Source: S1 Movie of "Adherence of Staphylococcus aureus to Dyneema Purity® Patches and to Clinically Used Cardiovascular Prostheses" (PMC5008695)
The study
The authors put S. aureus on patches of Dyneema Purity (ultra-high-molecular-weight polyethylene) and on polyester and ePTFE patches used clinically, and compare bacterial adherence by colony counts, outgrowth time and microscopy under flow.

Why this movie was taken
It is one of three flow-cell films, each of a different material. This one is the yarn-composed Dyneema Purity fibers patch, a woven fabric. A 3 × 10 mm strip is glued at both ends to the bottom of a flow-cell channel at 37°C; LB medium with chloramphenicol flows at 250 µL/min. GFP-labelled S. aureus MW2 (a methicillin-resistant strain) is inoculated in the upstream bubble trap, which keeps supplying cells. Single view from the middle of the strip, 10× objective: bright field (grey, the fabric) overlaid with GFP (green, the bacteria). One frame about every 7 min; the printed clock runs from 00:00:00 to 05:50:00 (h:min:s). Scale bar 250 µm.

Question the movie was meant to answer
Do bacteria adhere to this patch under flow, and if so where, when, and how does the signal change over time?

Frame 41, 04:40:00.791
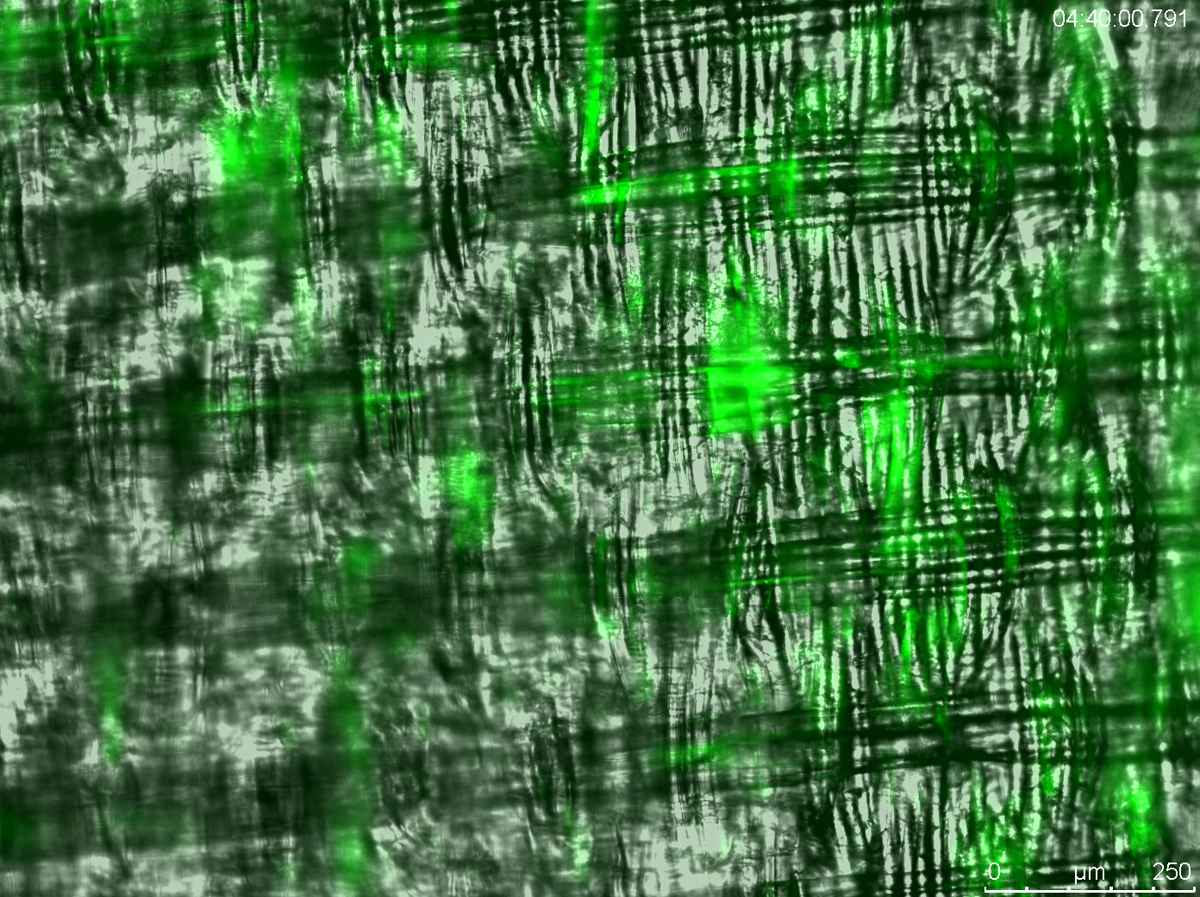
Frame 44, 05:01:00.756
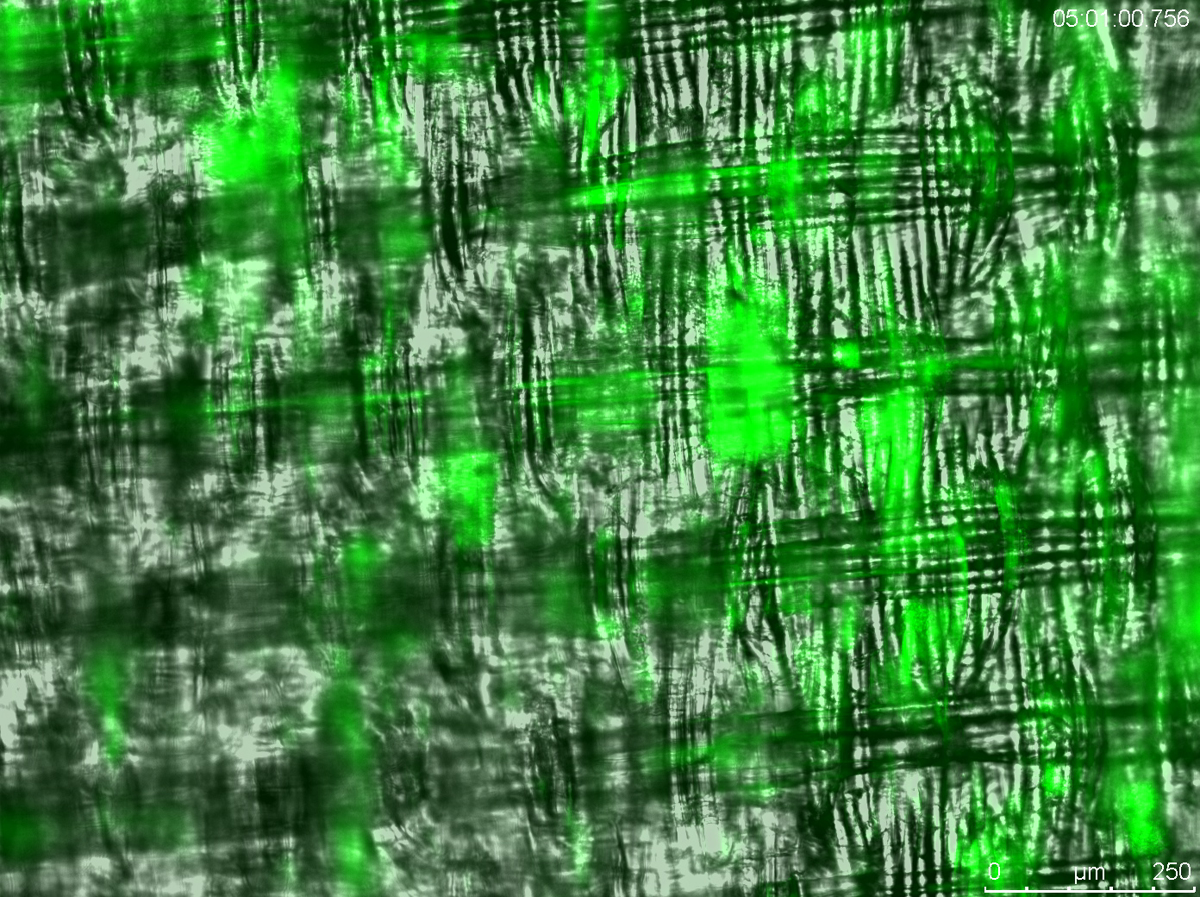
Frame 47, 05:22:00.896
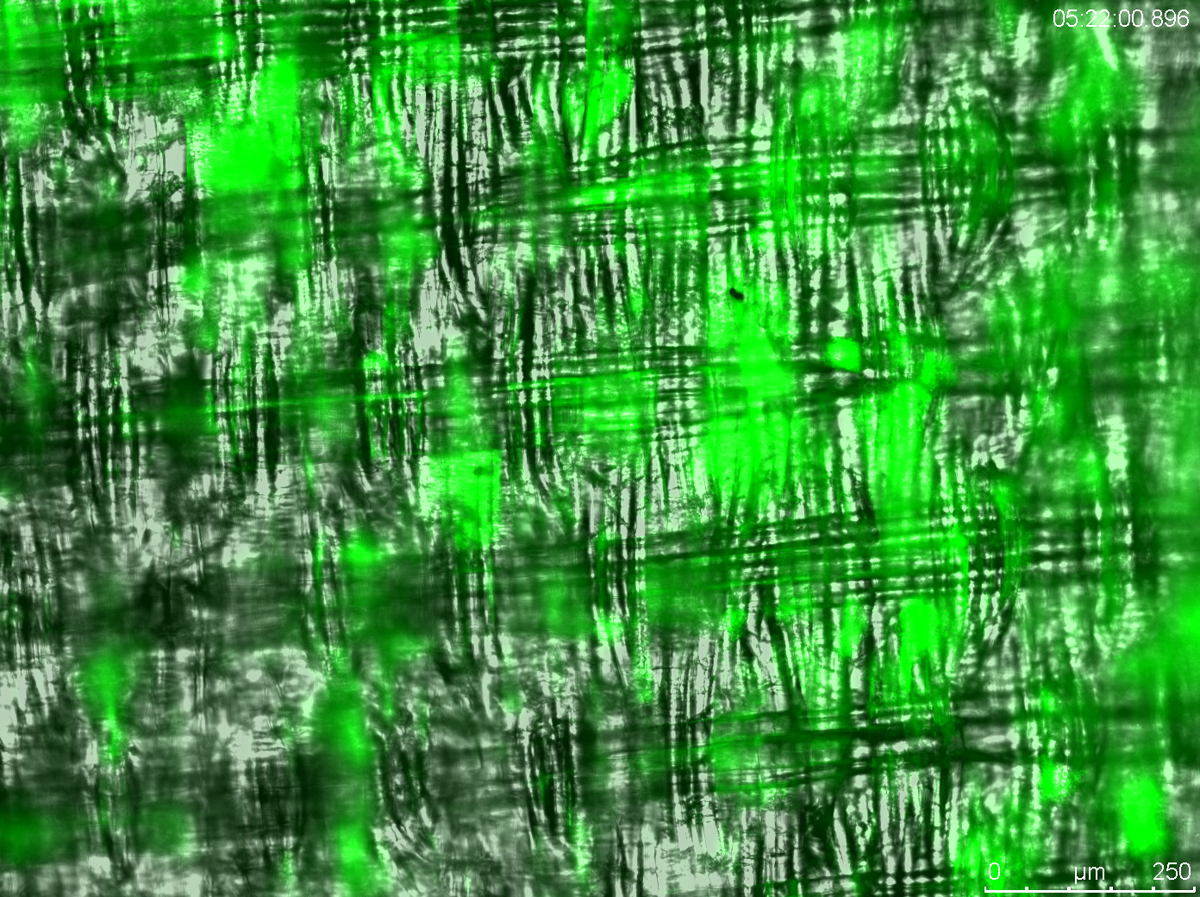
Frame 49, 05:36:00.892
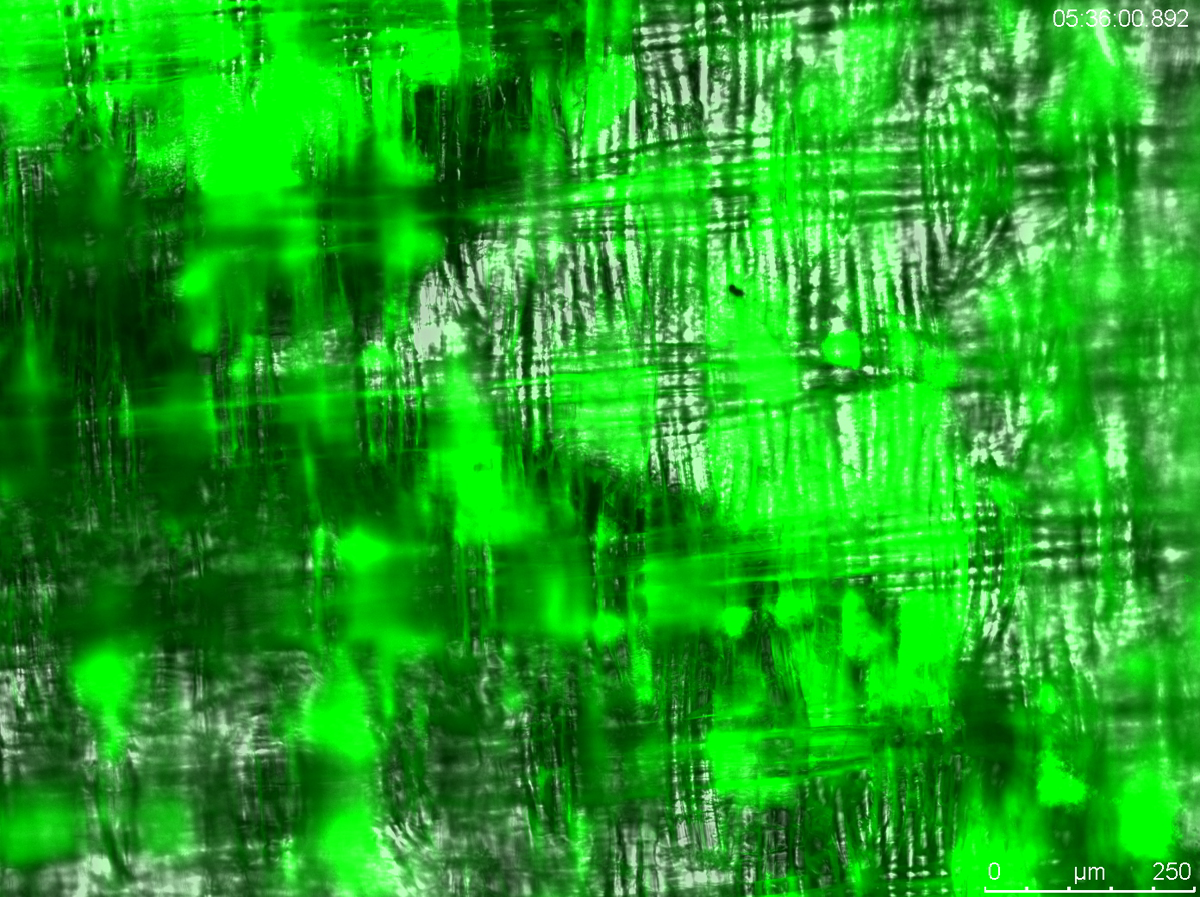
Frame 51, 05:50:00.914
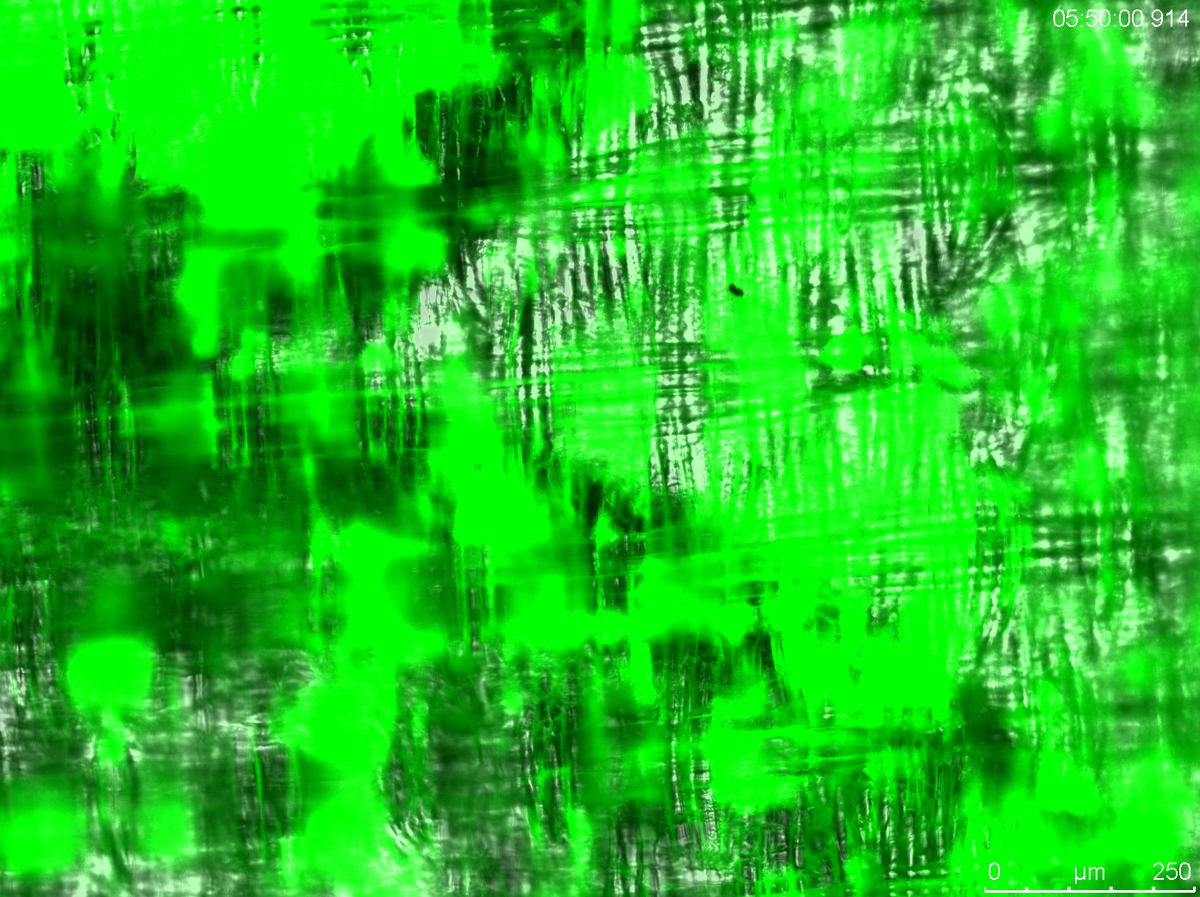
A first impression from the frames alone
An apparent air-liquid interface raises GFP over half the weave in one interval instead of clearing the bacteria. Seen: between 5:29 and 5:36 transmitted light is lost over about half the field while fibers and most bacterial populations keep their positions. My earlier measurement gave a GFP rise of about 70% in the dark zone and about 15% in the clear zone. Known: division cannot give 70% in 7 minutes when doubling takes 25 to 30 minutes, and a moving interface usually strips bacteria from smooth surfaces. Inference: air probably replaced liquid in the open weave. The woven grooves may then protect bacteria from interface stripping, with the added glow coming from reflection or from cells gathered in the remaining liquid. If protection is real, it matters for infections of woven implants.

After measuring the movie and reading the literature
Probable air bubble brightens bacteria late in movie
Near the end of the film about half of the woven patch suddenly goes dark in transmitted light, most likely because air got in; the green signal there jumps, probably for optical reasons, and most bacterial clumps stay in place, but nothing shows that the weave protected them.

What cannot be tested comes first. The file has no separate GFP channel, no frame inside the critical seven minutes, no fixed cells, no counts and no flat film that met a bubble. So the cause and the amount of bacteria retained are inferences from one event in one of three movies.

What is seen: MRSA clumps brighten for five hours on a woven polyethylene patch. Then, between 5:29 and 5:36, 44% of the field loses over 65% of its transmitted light, with another 20% partly dimmed. No other interval in the three movies does this. The edge is smooth and then nearly still. The clear half is the same weave shifted 4 um; fibre texture in the dark half is redrawn. Gas in the weave or a meniscus above it is the simplest cause, about 85%.

The green jump is real. In shadowed, unclipped pixels GFP rises 55-76% in the dark zone, depending on offset, and 15-19% in the clear zone; the dark zone had already risen 18-27% in the interval before. The true excess is about 1.3-1.4 fold.

Its form is mixed. In the lower lobe and partly dimmed zone it is mainly an added glow of about 30 levels, present even in nearly empty pixels. In the upper-left lobe it is mainly a gain, slope 1.52 after 1.23, with little added glow. That result is against my earlier wording of one diffuse haze. Light returned by new surfaces can give both forms; cells gathered in remaining liquid can too. I put mainly optical at 60%.

The bacteria: in the dark zone 77 of 108 clumps keep a peak within 6 pixels (about 11% by chance), against 80 of 91 in the clear zone; all 108 positions are brighter and none dims by over 20 levels. Wholesale clearing is therefore not seen. But the glow can hide moderate loss, peak retention is lower than in the clear zone, and the dark zone keeps rising faster afterwards. Loss of signal is, oddly, commoner in the clear zone (3.1% of pixels), at one edge.

Protection by grooves does not follow. On a flat surface, a controlled bubble removed much of a 4-hour Pseudomonas biofilm, little at 8 hours and almost none at 12. Nor is it shown that a contact line crossed the clumps.

The source text, all three figures and the table do not mention the event; Fig 3 is at 3.5 h and stated imaging lasts 5 h. The use of this result is as a caution: frames 49-51 should not be used to quantify adherence.

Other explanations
Cells swept or concentrated into remaining liquid: fits haze between clumps, the upper-lobe gain, the continuing rise, and 31 of 108 unmatched peaks; against, 0 of 108 positions dim and hardly any pixel loses signal, though added glow of about 30 could hide losses. About 30% as main contributor. 
Fast growth alone: matched clear zone gives 15-19% per interval; <3%. 
Overlay clipping: real in bright pixels, but the jump survives in dark unclipped pixels; <5% as the whole effect. 
Global exposure or gain change: clear zone keeps its trend; <2%. 
Opaque slough or debris: would hide clumps below or carry its own GFP; leftmost dark zone is weakly green; about 8%. 
Focus or fabric lift alone: S2 shows blurred texture without loss of light, while here the clear part stays sharp beside the dark part; about 5%.

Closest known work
PMC5460265 (opened), nearest: controlled air bubble over fluorescent P. aeruginosa biofilm on flat patterned channels. Same: gas-liquid interface over an hours-old biofilm. Differs: flat, fast imaging, other species, known bubble. Coverage fell 31.6 to 12.7% at 4 h, 44.6 to 38.7% at 8 h, 49.5 to 47% at 12 h, so retention with age needs no grooves. 
PMC10467344 (opened): bacteria held in partly drained sand by films, air-water interfaces and contact lines; same idea of retention in a drained porous medium, but soil columns without imaging of this kind. 
PMC3716708 (opened): staphylococci in a flow chamber with bubbles excluded; nothing relevant found. 
PMC92927: not in the open collection, a lead from memory only. 
Searches for textile shelter from interfaces and for glow from drained interfaces gave nothing direct (titles and abstracts only). Left as new: a single uncontrolled instance of probable gas entry into a colonised woven polyethylene patch with most clump positions kept; no new mechanism.

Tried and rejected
Raw zone means rejected because of clipping and changing grey. Offset varied (0, 15, 22): ratio changes, dark/clear contrast does not. My first claim that local gain was unchanged everywhere was withdrawn: the registered two-term fit with gain and additive controls shows it only roughly in the lower lobe, not in the upper-left. First estimate of clear-zone loss (4.1%, unregistered) replaced by 3.1% registered, so it is not just the shift; whether this is detachment or a moving out-of-focus mass at the right edge is unknown. In the lower lobe 2.2% of pixels lose >20 from 49 to 50. Peak matching is degraded by saturated plateaus, so the 31 unmatched dark-zone peaks are not proof of loss. Clumps near the event edge and later intervals are biased by clipping.

